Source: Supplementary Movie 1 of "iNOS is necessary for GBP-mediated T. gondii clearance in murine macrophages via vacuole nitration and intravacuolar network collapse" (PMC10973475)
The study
The authors infect mouse macrophages with the parasite T. gondii, which lives inside host cells in a membrane-bound vacuole, and test how interferon-inducible guanylate binding proteins (GBPs) and inducible nitric oxide synthase (iNOS) act on it.

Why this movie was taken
It is one of several example time-lapses following single parasites. The host cells are RAW 264.7 macrophages carrying Cas9 and an inducible GBP2 fused to the blue fluorescent protein mTagBFP2 (shown in magenta). They were primed with IFNγ and the TLR2 ligand Pam3CSK4, then infected with Me49 parasites expressing GFP (green). The set was filmed with or without the iNOS inhibitor 1400W; the caption does not say which applies here. Single panel, confocal, 20x objective, images every 20 min. The printed clock (h:min:s, apparently time after infection) runs from 01:00:00 to 19:20:00. Scale bar 5 µm.

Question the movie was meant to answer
How do the parasite's GFP signal and the GBP2 signal behave over time, and how are they placed relative to each other?

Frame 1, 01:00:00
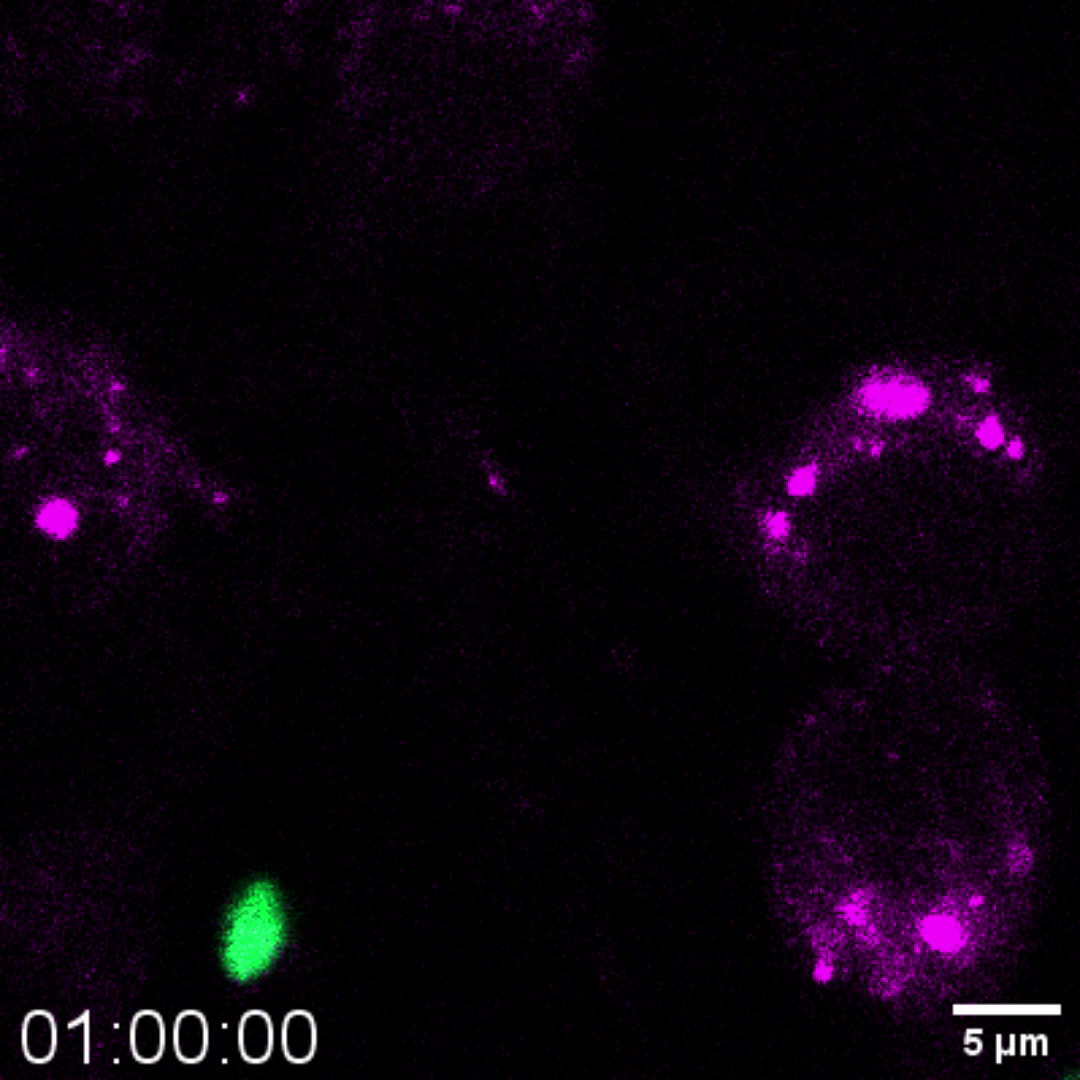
Activated macrophages are meeting *Toxoplasma*, a parasite that survives by sealing itself in a vacuole made largely from host membrane, which does not fuse with lysosomes. IFNγ priming arms the host against this. In earlier work, immunity-related GTPases and GBPs load onto the vacuole, the membrane can rupture, and the exposed parasite can die. IFNγ together with TLR2 stimulation also induces iNOS, whose nitric oxide can harm or restrain parasites and may affect the vacuole too. The movie tests whether GBP2 reaches this parasite, and whether its GFP, held in the parasite's cytosol, persists, multiplies with division or disappears.

At 1 h the parasite appears intact: its GFP fills a compact oval about 5 µm long, the size of a single undivided tachyzoite. No GBP2 coat surrounds it. Its host's outline is too faint to see, so the frame alone cannot confirm that it is intracellular.

Neighbouring macrophages vary in GBP2 level. They hold it as a dim cytosolic pool plus bright puncta, crowded in one cell around a dark, rounded region that is probably the nucleus. Because these puncta lie away from any visible parasite, they are probably GBP2 storage assemblies, overexpression aggregates or reporter collected in lysosomes, rather than vacuole targeting.

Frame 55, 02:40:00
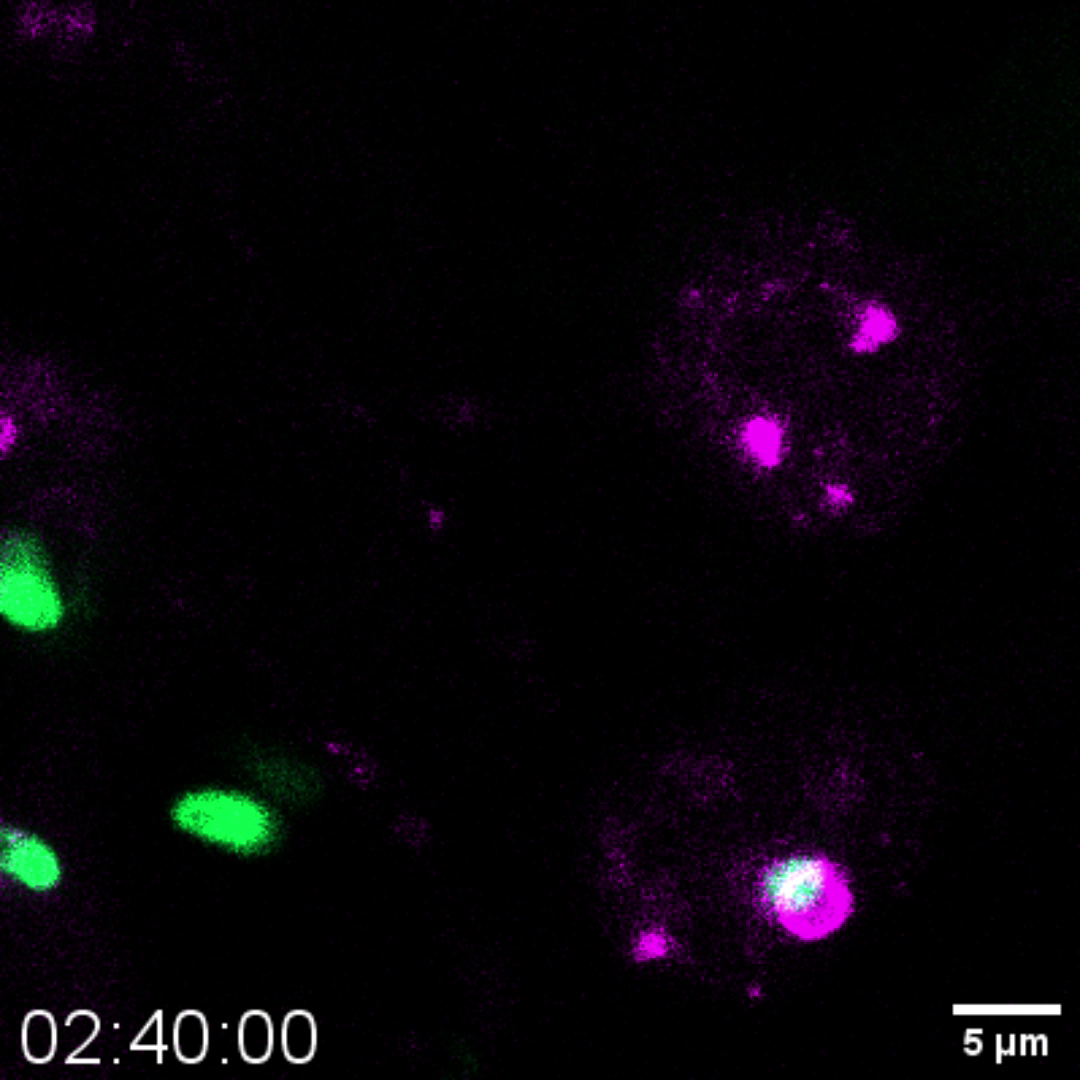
The lower macrophage has closed a GBP2 coat around a parasite that stays in view, but this is not the first attack here. At 01:20 a round, GFP-filled parasite about 2.7 µm wide, in a macrophage at the field edge, already carries a bright GBP2 crescent; it then leaves the view. In the lower cell, a parasite reached the margin by about 01:40, and one at its edge still had no complete coat at 02:00. By 02:20 GBP2 formed a closed ring about 3 to 4 µm across, so, if this is the same parasite, the coat assembled within about 20 minutes, from the cytosolic pool, the puncta or both.

At 02:40 GBP2 forms a thick cap and overlaps all of a small, round GFP patch. In fibroblasts mGBP2 can pass the vacuole membrane and reach the parasite (PMC4786432), but coat above and below it in the optical section could look the same. GFP was barely visible inside the ring at 02:20, but other parasites dimmed then too, suggesting a focus shift rather than loss.

The parasite described at 1 h is probably not the targeted one: a similar single oval remains uncoated and undivided, changing orientation, perhaps still extracellular. A parasite at the field edge carries a much weaker GBP2 signal at 02:40.

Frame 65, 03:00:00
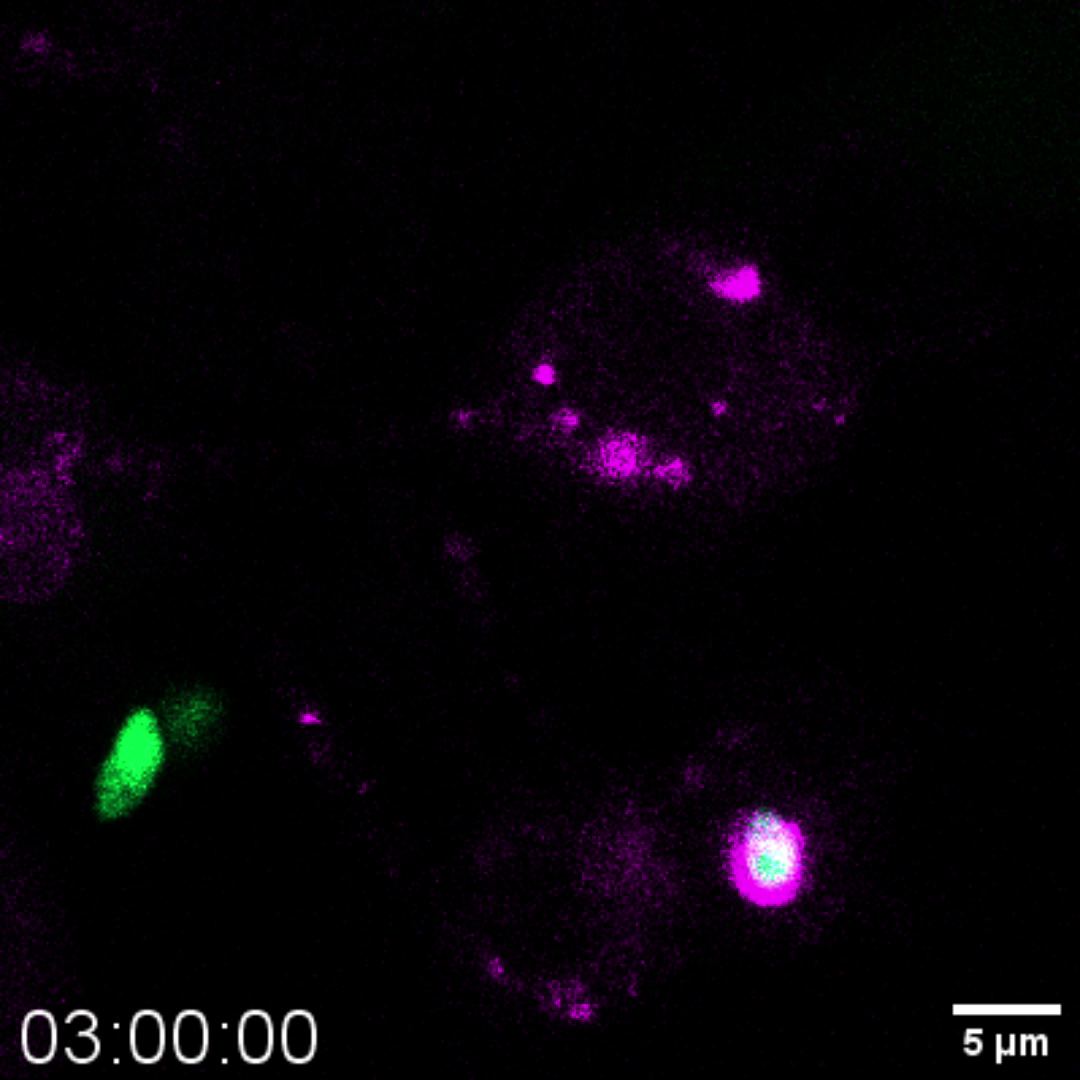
The GBP2 coat now holds a parasite that still retains its cytosolic GFP 40 minutes after the closed ring was first seen, so targeting has not yet visibly killed it. GBP2's lopsided cap has become a closed oval shell about 3.5 by 4.5 µm, with GFP in its middle. This persistence supports the earlier reading that the dimming at 02:20 was a focus shift, and suggests that the parasite's own plasma membrane still holds. GBP2 also overlaps all of the GFP. It may have crossed a damaged vacuole membrane onto the parasite, but a 20x optical section could blend coat above and below it.

The host keeps only faint haze and weak puncta outside the coat, consistent with much of its in-focus GBP2 being concentrated there. The puncta-rich neighbour's assemblies rearrange without any visible parasite, so they are mobile and unrelated to targeting. In another macrophage, at the field edge, a faint rounded GBP2 patch without GFP could be the face of a second coated vacuole.

The uncoated parasite has turned again. A dimmer, also uncoated GFP body touches it, probably a second parasite mostly out of focus. The GFP-bright parasites at the field edge are no longer visible, probably because they moved out of view rather than died.

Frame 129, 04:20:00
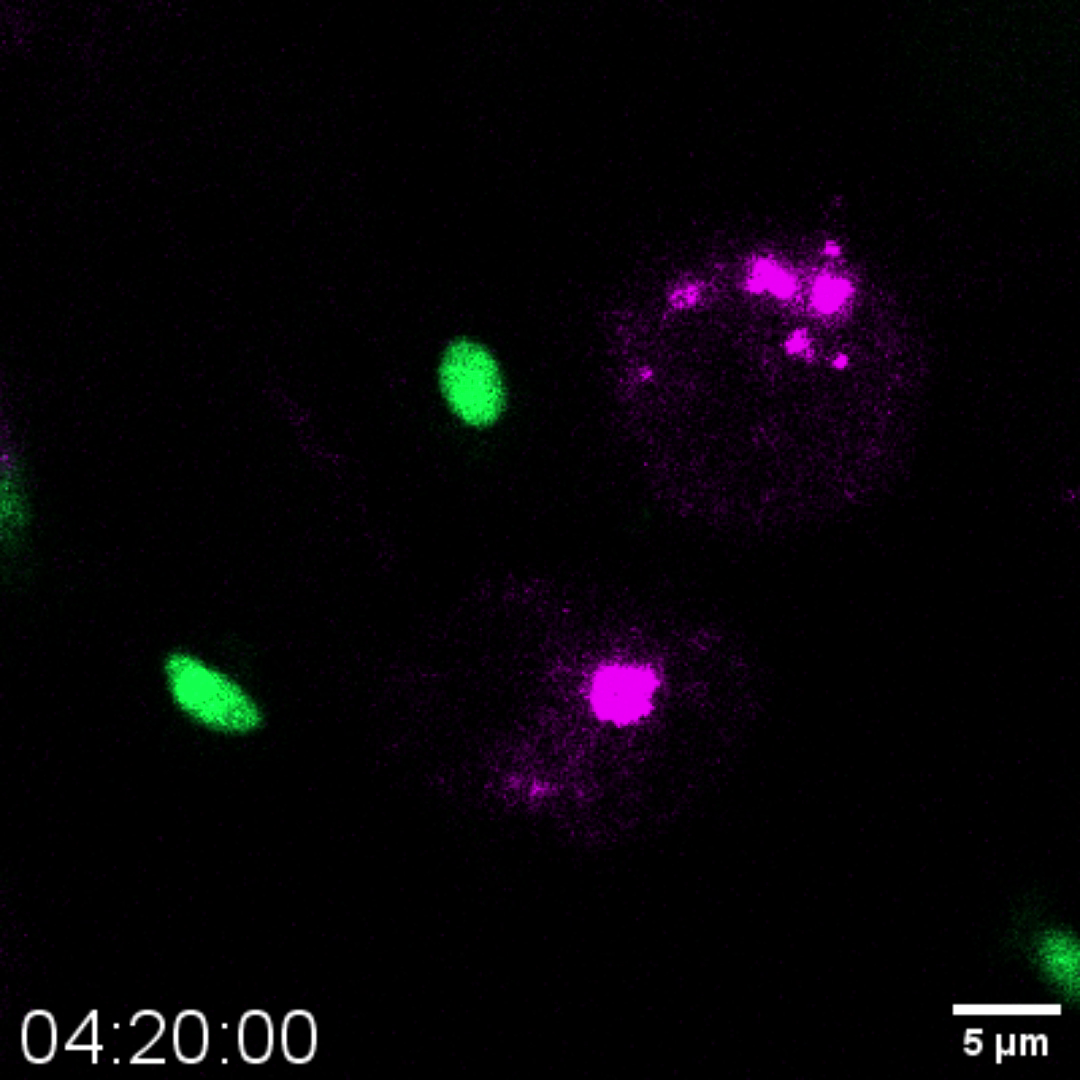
The targeted parasite loses its GFP in this interval, and the authors mark it "Killed" at 04:00. At 03:20 its oval tip still reached past the coat; by 03:40 it was a sphere about 3 µm wide. In fibroblasts, GBP- or IRG-coated vacuoles round up just before they rupture, and parasites die soon after IRG-linked rupture (PMC4786432, PMC2629126). By 04:00, at least 80 minutes after the closed ring was first seen, GFP was at background. Uncoated parasites stay bright, so bleaching or a focus shift is unlikely. Yet no GFP haze appears in the host at 04:00 or 04:20, so released GFP must have been lost quickly, or been degraded or quenched in place. Escape is a weaker alternative: an uncoated oval appears about 13 µm away at 04:00.

GBP2 already overlapped nearly all of the GFP before its loss. The GBP2 body then contracts by about a quarter, as if the coat collapsed onto a corpse or an emptied vacuole.

Other targets are marked more weakly. At 03:20 GBP2 speckles a dim parasite beside the uncoated one and rings a vacuole about 5.5 µm wide in a macrophage at the field edge; at 03:40 that ring holds faint GFP and another edge parasite carries a thin coat. Their fates lie outside the view.

At 03:40 the coated vacuole lay beside a separate dim cell, so its assignment to the lower macrophage is uncertain. The puncta-rich macrophage sends no GBP2 to the uncoated oval near its margin.

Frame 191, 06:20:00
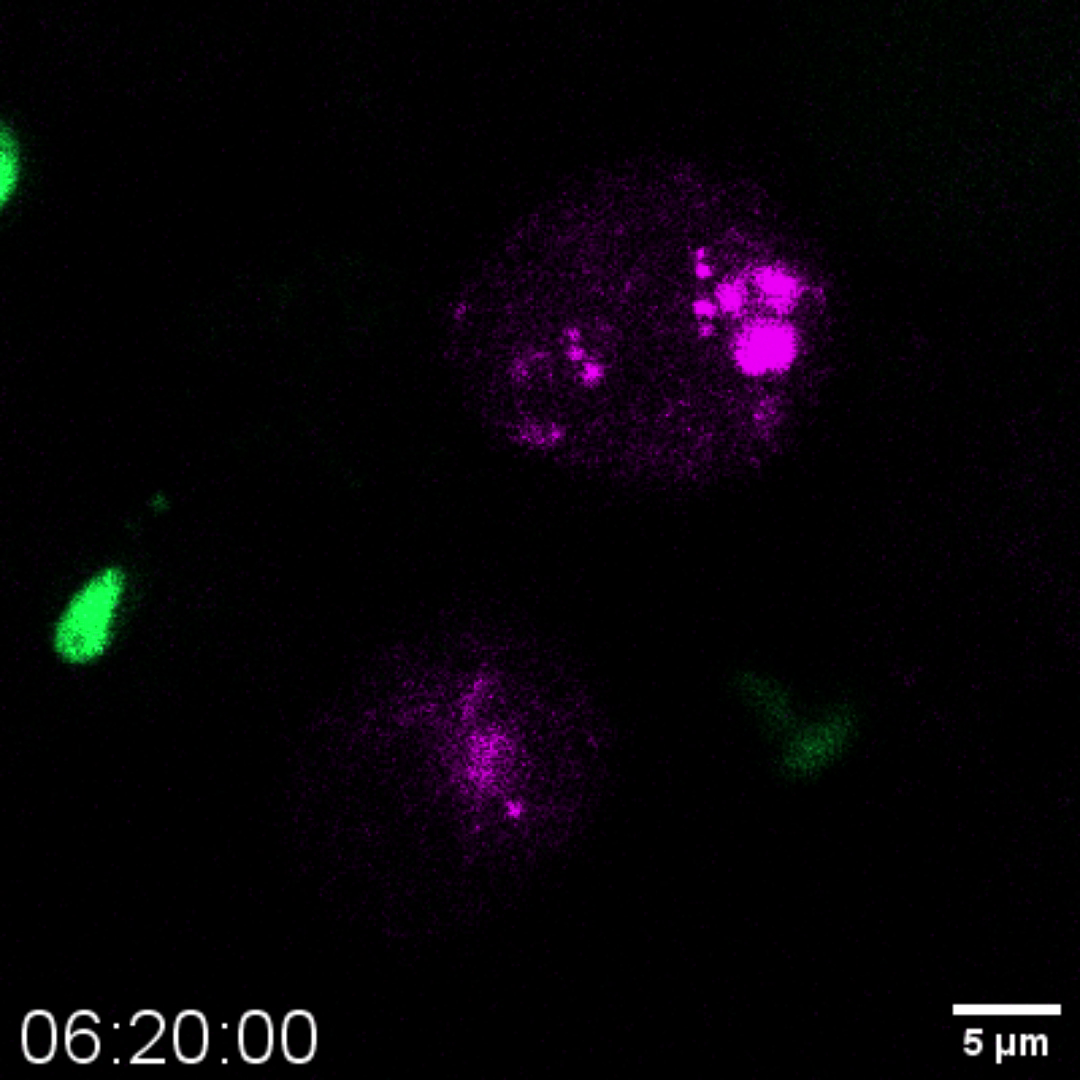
A second parasite dies, this time with no visible GBP2 coat. The oval beside the puncta-rich macrophage was bright at 04:20; by 04:40 it was gone, and faint GFP filled a rounded area the size of a macrophage where it had been, sparing a darker zone of about 6 µm that is probably the nucleus. Its membranes probably ruptured, spilling GFP into the cytosol of a host with almost no detectable GBP2 reporter. That parasite was therefore very likely intracellular, not extracellular. The missing coat says little about GBPs in general, because this host had no reporter to recruit: nitric oxide, IRGs or untagged GBPs could have killed the parasite. The haze turned speckled by 05:00 and fell to under a third of its 04:40 level by 05:20. The host may have lost its own membrane integrity, since fibroblasts die about an hour after their parasite in earlier work (PMC2629126); degradation is also possible. The coated parasite showed no such spill when it lost its GFP, and its apparent host keeps its cytosolic GBP2.

GBP2 stayed packed in the first corpse's body through 05:40, well over an hour after GFP loss. By 06:00 only a diffuse patch and small puncta remained. The coat may have disassembled as the corpse was cleared, or moved out of focus; the neighbour's puncta remain sharp, so any shift was local.

The parasite farthest from these macrophages stays uncoated; its dimming reversed, so it was not dying.

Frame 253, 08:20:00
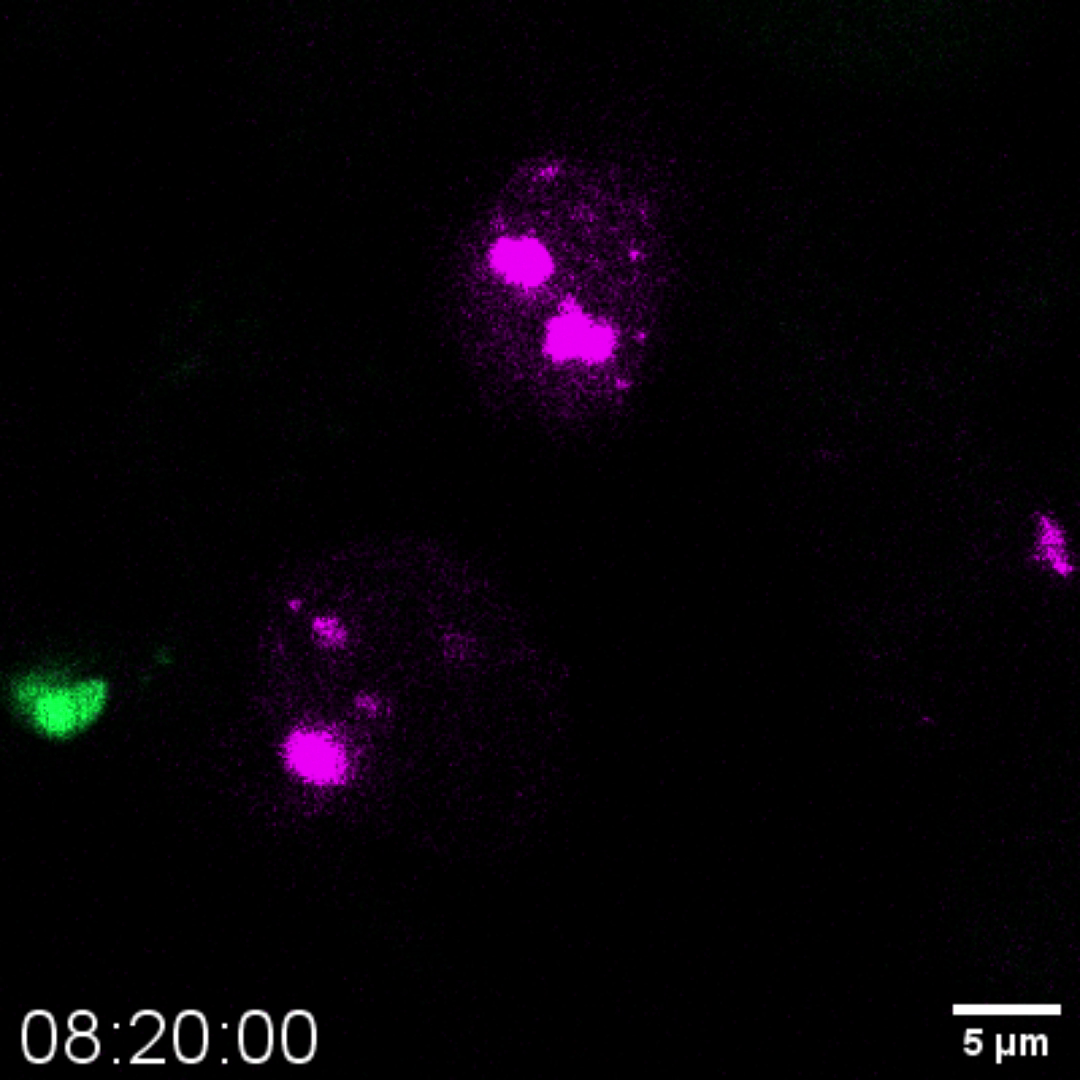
The first corpse probably still holds its GBP2. A dense body about 3 µm wide is back in the lower macrophage at 06:40, blurs at 07:00 and is compact again from 07:20, all without GFP. That weakens my suggestion that the coat had disassembled by 06:00; it more likely left the focal plane, so GBP2 can apparently stay on the remains for over four hours after death.

The puncta-rich macrophage stretches, draws in its extension and rounds up, while its scattered GBP2 puncta gather into two large bodies, already distinct at 07:00. Neither contains GFP, so they are probably merging or clustered aggregates, though an older, GFP-negative corpse cannot be excluded.

The distant parasite remains uncoated and keeps its GFP. Its single oval broadens at 08:20, which could be early division or merely a turn. Another, two-lobed GFP object, perhaps a pair of parasites, is last seen at 07:00 and gone by 07:20 with no coat or spilled GFP seen, so death and movement out of view cannot be separated.

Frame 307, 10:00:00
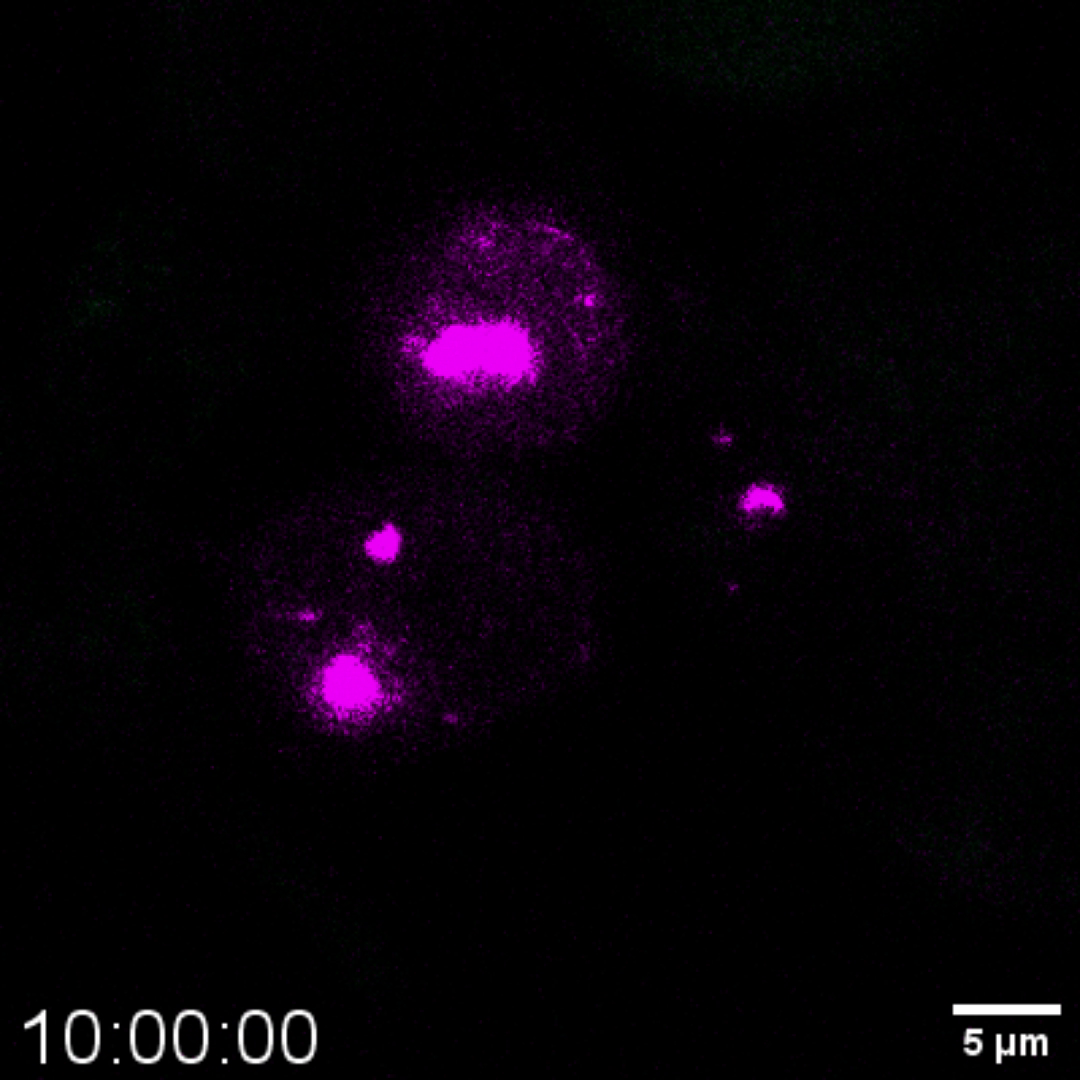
With the last visible parasite gone, the macrophages are now mainly rearranging their GBP2 assemblies. That parasite probably left the view alive: its GFP slid off the field edge by 09:20, uncoated and without a spill of GFP into a host. It was last seen whole at 08:40, so whether it was dividing stays unresolved.

In the rounded, puncta-rich macrophage, the two large GBP2 bodies touch at 09:00, are distinguishable again at 09:20, and form one mass about 5 µm long by 10:00. They may be fusing or merely packing together, perhaps through transport toward the cell centre; neither shows GFP.

The lower macrophage still holds the presumed corpse's GBP2 six hours after GFP loss, suggesting slow clearance or a stable assembly. A smaller GBP2 body beside it has become more compact and bright, possibly by gathering nearby puncta.

Another GBP2 structure enters, probably carried by a migrating cell too dim to outline. It looks curved at 09:00, then rod-like, then cap-like, so it could be a partial coat on GFP-negative remains or a turning aggregate.

